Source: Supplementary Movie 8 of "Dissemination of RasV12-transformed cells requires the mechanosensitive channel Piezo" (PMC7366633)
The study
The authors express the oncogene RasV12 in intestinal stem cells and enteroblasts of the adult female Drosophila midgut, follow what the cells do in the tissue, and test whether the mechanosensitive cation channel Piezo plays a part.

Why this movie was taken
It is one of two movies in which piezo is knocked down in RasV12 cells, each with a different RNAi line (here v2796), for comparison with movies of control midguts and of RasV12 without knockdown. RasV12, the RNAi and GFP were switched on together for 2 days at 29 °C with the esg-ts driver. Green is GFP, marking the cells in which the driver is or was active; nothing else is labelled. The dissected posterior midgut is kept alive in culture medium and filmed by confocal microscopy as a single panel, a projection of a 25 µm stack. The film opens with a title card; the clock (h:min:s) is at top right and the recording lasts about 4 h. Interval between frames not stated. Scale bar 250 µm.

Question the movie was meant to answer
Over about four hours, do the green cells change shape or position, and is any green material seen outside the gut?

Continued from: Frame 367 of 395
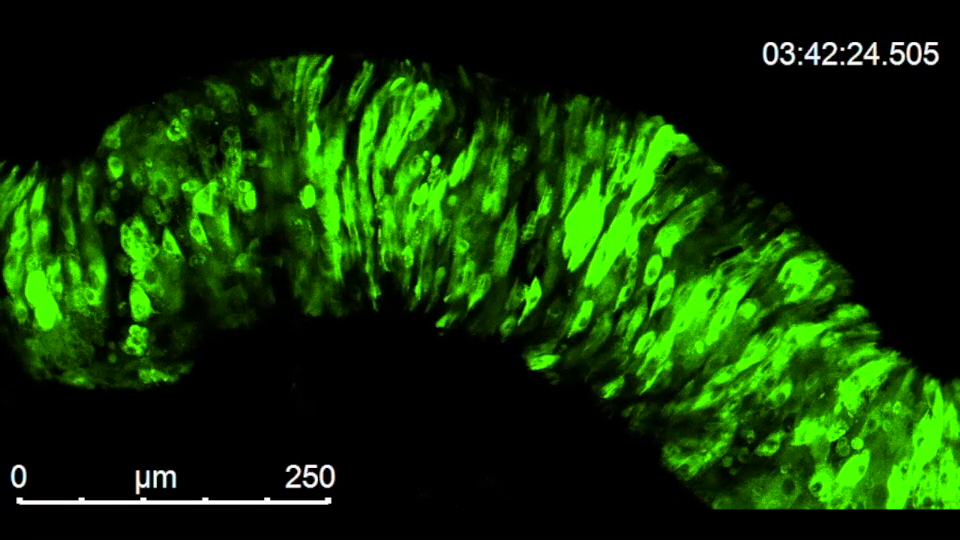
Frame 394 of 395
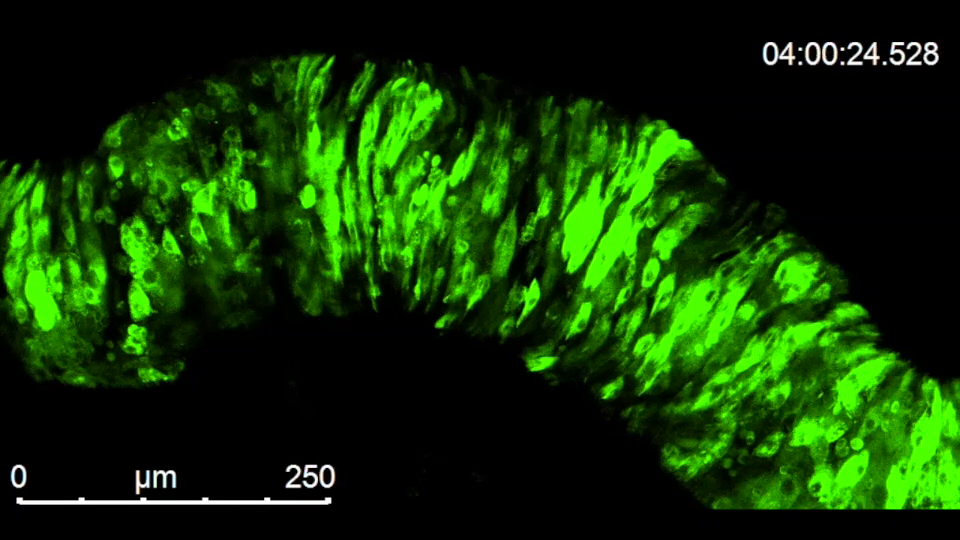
The gut has come nearly to rest, and the RasV12, piezo-knockdown cells stay where they are. Over these last 18 minutes the posterior arm, the bend and the bright pair hardly move. In the anterior arm, the slit and the small dark space beside the convex tips fluctuate, then both become thin or indistinct in the last four minutes, as the bright tip over that space thickens. Their closing together points to a shared cause, such as slight strain or a change in depth, rather than separate cells crawling, and makes lasting gaps in the epithelium unlikely. The stalked bulb deeper in that arm remains a sphere of about 10 µm and stays in the epithelium.

Across four hours, most visible shape and position changes are explained by passive deformation; the bulb's slow rounding is the clear exception. I saw no cycling blebs, crawling or detachment, and no GFP-positive cell outside. This fits Piezo being needed for RasV12 cells to leave, though not for their earlier expansion and elongation. One gut cannot prove that: rare exits, exits outside the imaged depth or declining health in culture could also explain it, so the control, RasV12-only and second RNAi movies are needed.

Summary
In the midgut, stem cells renew the epithelium through enteroblasts. RasV12 keeps MAPK signalling on in these cells, and Piezo could supply a tension-driven calcium signal for deforming or moving. After two days of RasV12 with piezo knockdown, GFP cells already crowd the tissue at time zero, many long and lying across the tube. Growth, differentiation and inherited GFP probably explain the crowding (in other midgut work EGFR/RAS/MAPK signalling is sufficient for enteroblast and enterocyte growth [PMC5436070]), but all of it preceded filming.

During the film the main event is passive. The bend opens fastest at the very start, at about 7–8 µm per minute in the first two minutes, then at about 2 µm per minute from 6 to 20 minutes and more slowly after that. The posterior arm shifts about 25–30 µm in the first 6 minutes, another 30–50 µm by 68 minutes, and about 27–34 µm more by four hours. The convex wall slides anteriorly and is shortened by more than 50 µm between the apex and the bright pair. Two pulses with a partial recoil between about 1 h 16 min and 1 h 36 min, and a small reversal by about 2 h 10 min, suggest that weak muscle tone or explant movement adds to elastic relaxation. Cells lean and crowd but mostly keep their neighbours. Motion nearly stops after about 3 h 40 min. The control gut of the same study also changes its curve while filmed, so this motion is not specific to the genotype.

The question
Green cells do change position and tilt, but mostly together with the tissue (frames 35, 40, 133, 271 and 394). The bright pair and the small rounded bodies remain recognisable throughout. One clear shape change is not passive: a stalked bulb in the anterior arm shortens and rounds from about 13 × 6 µm at frame 175 to a sphere of about 10 µm by frame 394, mostly between about 1 h 36 min and 3 h 10 min, and stays in the epithelium. One bright cell near the concave edge of the posterior arm dims near 1 h 36 min, probably by leaving the imaged depth. Some convex-margin tips taper, thicken or become blunt, and one bright tip bulges by frame 394; active shape change there is not excluded. I saw no cycling blebs, crawling or detachment. Outside the gut I saw only subcellular specks and faint debris of unknown origin, and no GFP-positive cell.

In the RasV12-only movie of the same study, by contrast, round GFP beads stud the gut margin and clusters of specks lie in the medium by the end; another shows a whole round cell outside the gut. Here the margin stays free of such beads. The movie answers the descriptive question fairly clearly for this gut and imaged depth. It answers Piezo's role only partly: the contrast fits a requirement for blebbing and leaving, but it compares single guts, and culture health is untested.

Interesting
First, long cells lie mostly across the tube, while rounder cells with dark centres are common in the posterior arm beside the bend (frames 133 and 394). The control gut also has long GFP cells across the tube, so RasV12 is not needed for that orientation. Circular muscle or crowding may set it, or regions may differ in cell fate. The pattern is clear; its cause is uncertain. Labelling muscle, membranes, Delta and Pdm1 in optical sections would test this.

Second, small rounded GFP bodies near the bend persist for four hours, while the stalked bulb rounds up over more than an hour without dividing or detaching. They could be small progenitors, lasting protrusions, slow swellings or dying cells. In the study's RasV12 close-up, lobes on one cell also last for hours, but they keep changing shape, which these bodies near the bend do not. I am confident of the persistence and the rounding, not of identity. Nuclear, membrane and cleaved-caspase markers would distinguish them.

Third, the convex wall is compressed for more than an hour and a half, yet no cell is seen leaving. Compression alone may not trigger exit when Piezo is reduced; low force or a poor viewing depth could also explain it. This is a guess. Applying controlled bending or compression to RasV12 guts with and without knockdown, with GCaMP and a muscle marker, would test it.

